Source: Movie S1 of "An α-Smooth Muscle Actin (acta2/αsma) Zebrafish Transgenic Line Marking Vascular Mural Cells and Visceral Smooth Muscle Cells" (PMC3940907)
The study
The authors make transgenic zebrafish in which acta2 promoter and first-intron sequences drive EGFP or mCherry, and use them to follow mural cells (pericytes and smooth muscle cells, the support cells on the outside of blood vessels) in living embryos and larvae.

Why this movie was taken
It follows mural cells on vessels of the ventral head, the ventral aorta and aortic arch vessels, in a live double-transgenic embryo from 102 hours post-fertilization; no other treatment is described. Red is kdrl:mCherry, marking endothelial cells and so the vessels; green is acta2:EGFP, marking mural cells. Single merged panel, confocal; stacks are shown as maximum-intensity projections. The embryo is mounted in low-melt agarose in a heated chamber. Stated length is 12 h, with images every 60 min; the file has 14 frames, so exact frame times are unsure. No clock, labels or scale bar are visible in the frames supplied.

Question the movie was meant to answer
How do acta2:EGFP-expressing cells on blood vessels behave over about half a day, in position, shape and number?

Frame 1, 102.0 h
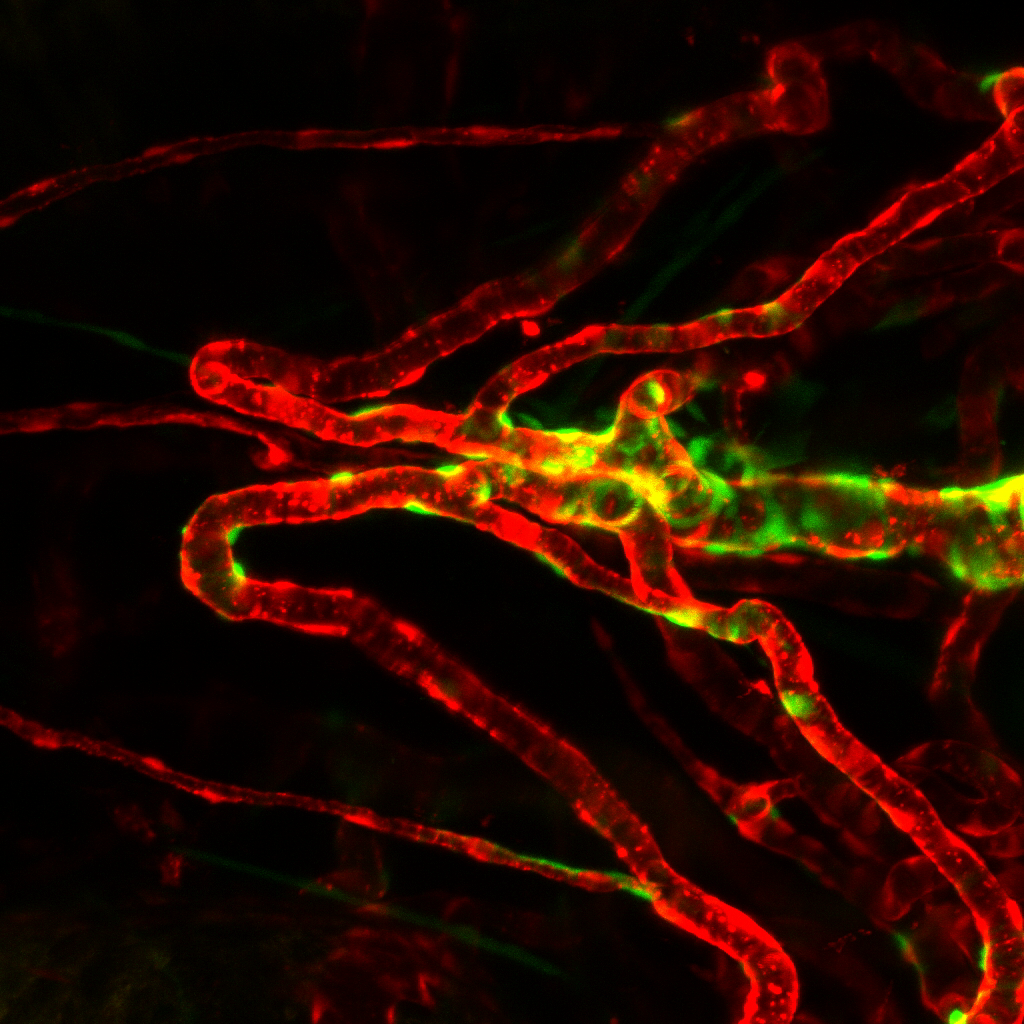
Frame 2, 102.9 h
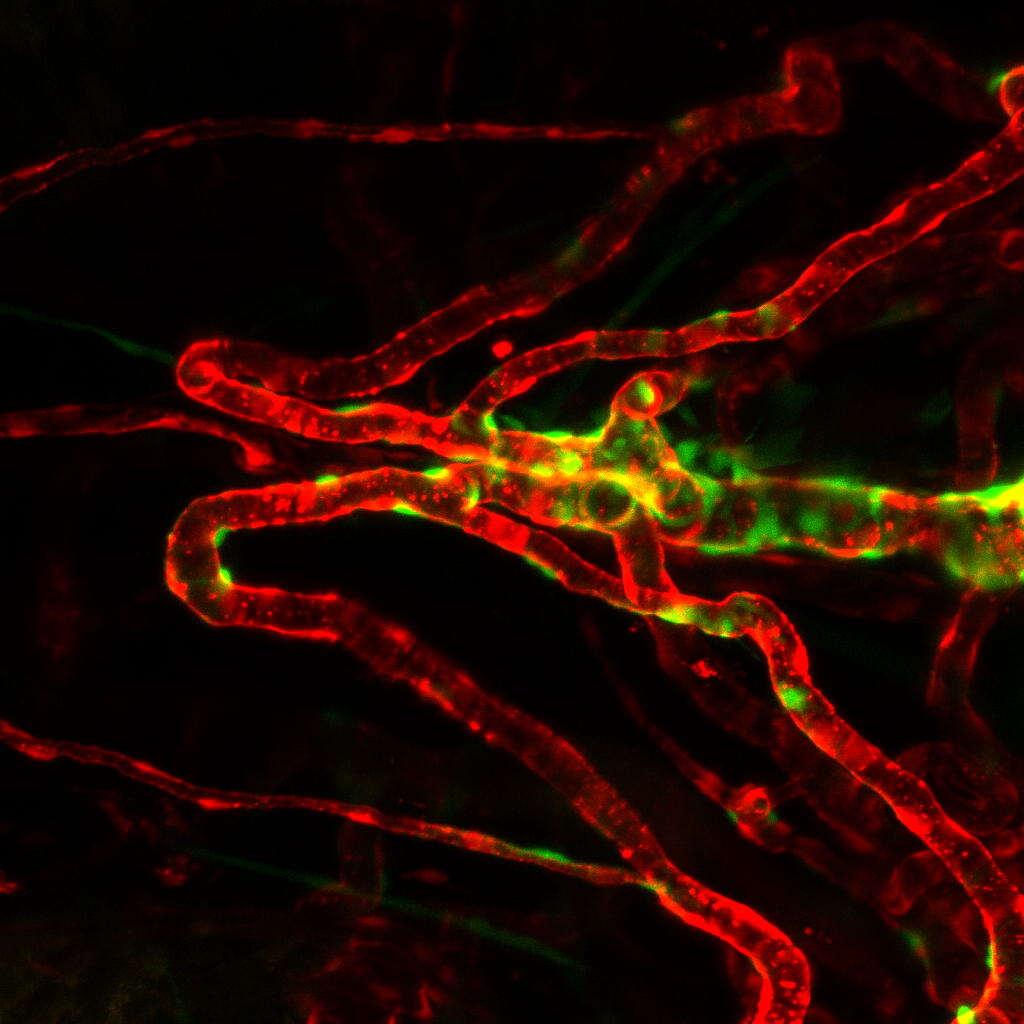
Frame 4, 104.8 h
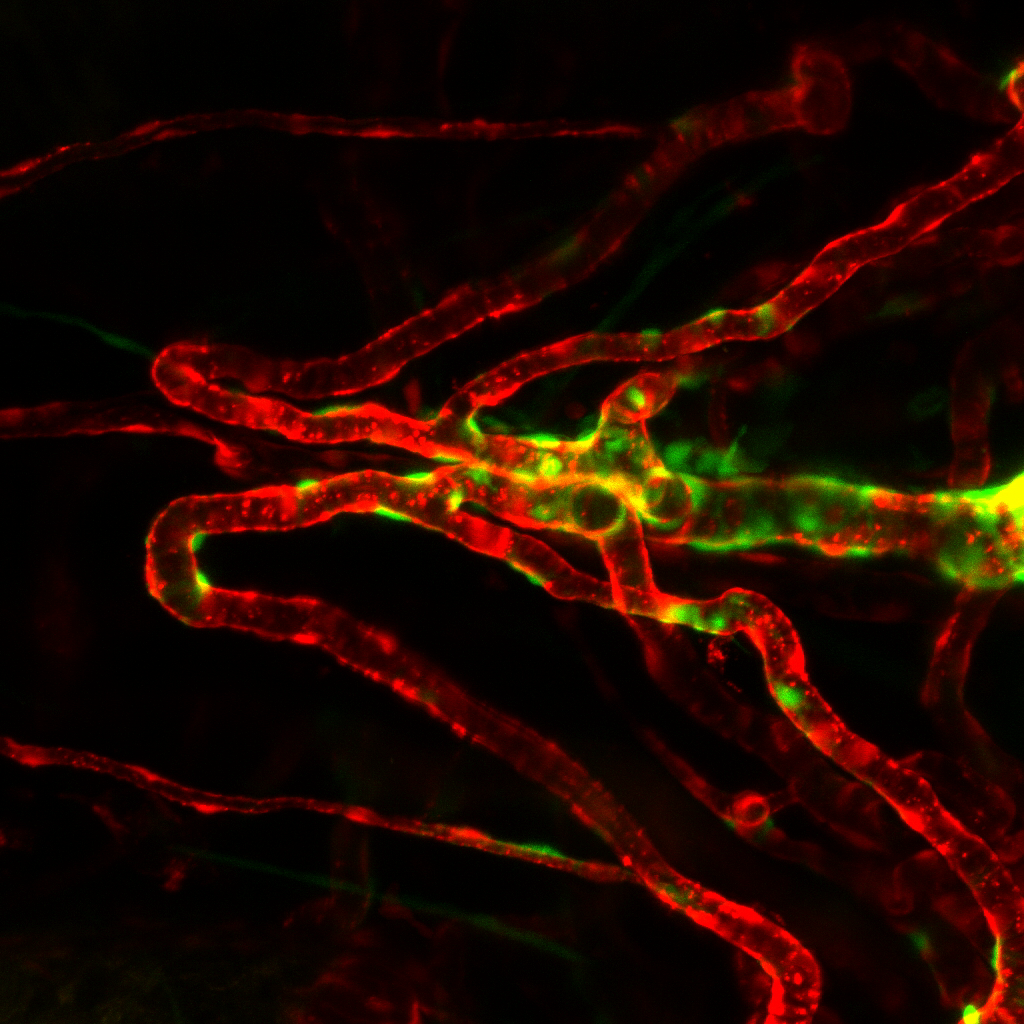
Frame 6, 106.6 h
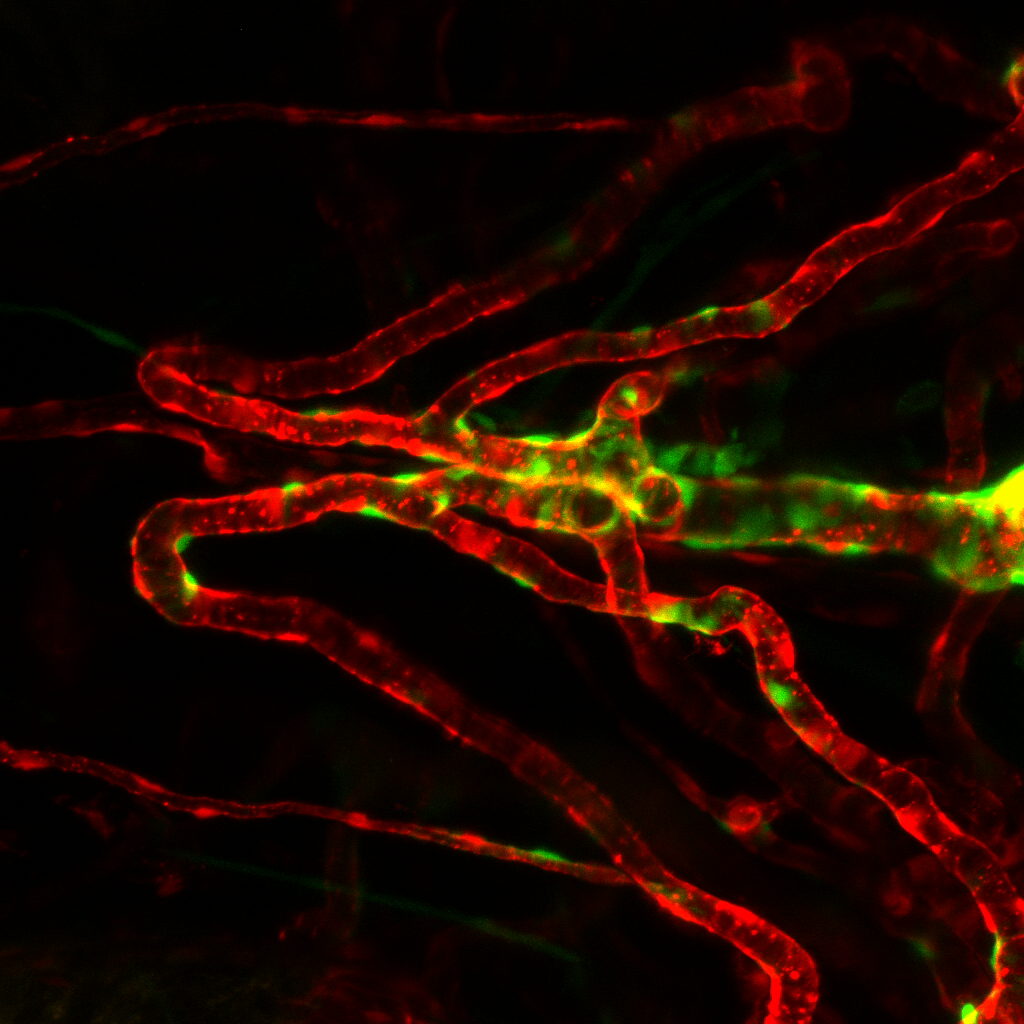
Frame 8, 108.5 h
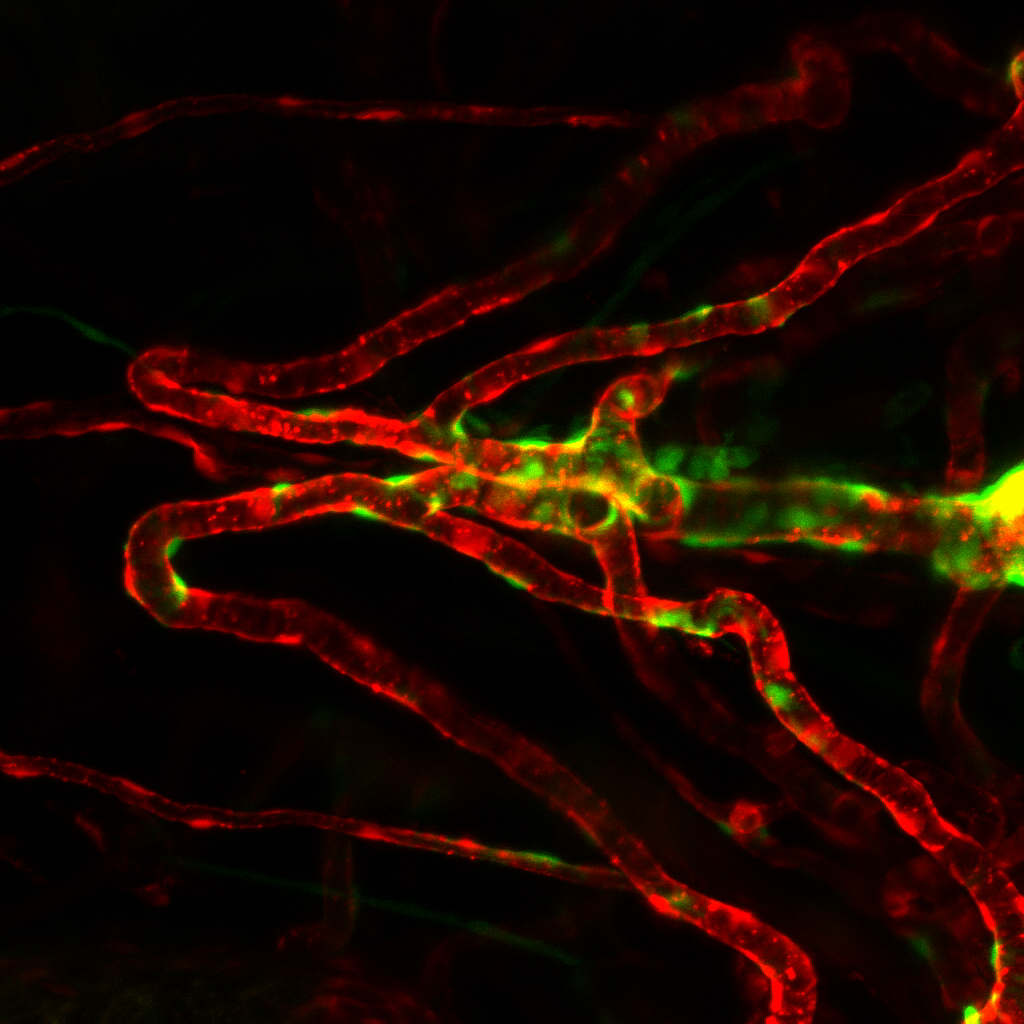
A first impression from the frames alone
Mural cell body appears to move from a side branch onto the parent artery and then stop. Seen: an acta2:EGFP body at the vessel mouth occupies an intermediate position, then lies on the parent artery wall and stays there, while the junction barely moves and the neighbouring elongated cell holds its place. Known from notes: hindbrain mural cells move along connecting vessels onto new branches, the opposite direction. Inference: acta2-positive cells may still redistribute between vessels after differentiation, or a nucleus may shift inside a cell that already straddles the junction.

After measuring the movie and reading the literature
Vessel support cell shifts onto the parent artery
In one living zebrafish head, the bright body of one vessel-supporting cell shifts by roughly 8 micrometres, as seen in a flattened image, from the mouth of a thin side vessel onto the larger artery in about three hours and then stays, in a movie published to show that such cells hardly move.

This rests on one event in one movie, in maximum projection at about one frame per hour. There is no z-stack, no nuclear marker and no second movie, so whether a whole cell changed vessel cannot be tested.

What is seen is nevertheless clear. At the mouth of the lower thin side vessel, an EGFP-bright mural cell body lies outside the artery's outline in frame 1, moves through intermediate positions, and from frame 4 lies inside that outline, where it stays. Small red landmarks put the shift at 28-33 px. A stricter test lowered this: the artery stretches in projection over the same frames, hardly moving upstream but by +18 to +21 px at its bend. Near the mouth it moves only +1 to +6 px, leaving about 25 px or more, roughly 8 µm. Both other bodies checked on the artery travel with their vessel, including one at the bend that I had first taken for a second mover. The body ranks third of 73 green features for unexplained movement, behind two faint fibres, though 2 of 123 red features score as high. A brightness swap between fixed bodies fits the middle frames badly.

The first reader's details need changes. Faint green is already present on the artery in frame 1, so the cell probably straddled the mouth. The neighbour is not still: its peak shifts the other way, and a green strand joining the two is lost from the neck by frame 2. Summed green in the box also falls by 57%, which I cannot explain and which a change in depth could produce.

My reading, at about even odds, is that the cell body slid into a part of the cell already on the artery. Tilt or bending of the vessels contributes and could, at about 28%, account for the appearance. Cause and purpose are untested.

The authors write that these cells 'for the most part' do not migrate, and the movie legend says they do not appear to move. Fig 9 includes the junction, tiny, outside its insets and unmarked; Figs 2, 4, 8 and S1 are static. One cell does not contradict a statement made for most cells. The nearest known result is that hindbrain mural cells relocate their bodies into extended processes and stop near day 5 (PMC8537713). What remains new is small: one acta2-positive cell in the ventral head, moving from branch to parent.

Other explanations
1. Tilt, local vessel bending, or branch end overlapping the artery in projection (about 0.28). For: the artery stretches by about 20 px between its upstream part and the bend in the same frames, shear up to 19 px, the branch fades, summed green falls 57%. Against: local vessel movement near the mouth is only +1 to +6 px in x; other bodies on the artery stay with it; a roll putting an edge feature this far inside would be large. My geometric estimate (inference) is that a tilt matching this stretch could add perhaps 10-16 px, so it is probably a real but minor contributor.
2. Whole cell transfers between vessels (about 0.12). For: green lost from the neck. Against: artery-side processes in frame 1 and faint green at the mouth later.
3. Two cells changing brightness or depth (about 0.07). For: peak falls 189 to 73, hourly frames. Against: poor unshifted mix fits.
4. Late separation of dividing cells (about 0.03). For: the strand in frame 1, and the neighbour moving the other way. Against: no rounding or division seen; the bodies are already about 84 px (26 µm) apart in frame 1.

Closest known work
Nearest: PMC8537713 (opened, passages; review): hindbrain mural cells extend processes along inter-endothelial junctions and 90% advance by relocating the cell body to a node in the process, 'as if they had jumped', often with division; migration arrests around 5 dpf. Same: cell body relocating into an existing process, about 4-5 dpf. Left as new: an acta2-positive ventral-head cell, from thin branch to parent artery, no division seen, one case. The primary study was not found in my searches. PMC3940907 (source, opened): same movie, states stability. PMC11236418 (opened, passages): acta2 cells arise from pdgfrb progenitors on circle of Willis arteries; passages returned show no movement between vessels. PMC5289940 (opened, passages): recruitment to arteries, not relocation. PMC13345136 (abstract opening only): mouse pericytes at bifurcations wrap several branches; supports straddling, not movement.

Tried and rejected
A check residuals used drifting red windows; replaced by return-checked tracks. Two of the four landmarks in a check lie on a straight vessel edge and can slip along it, so full-width windows were added; these exposed the artery stretch and lowered the estimate. The green feature at the bend, first suspected as a second mover, turned out to move with its vessel. Neck widening after the cell leaves: width profiles too noisy, not used. The crop meant for the opposite-side junction missed it, so it is not a control. Repeated frames: none, every consecutive pair differs.

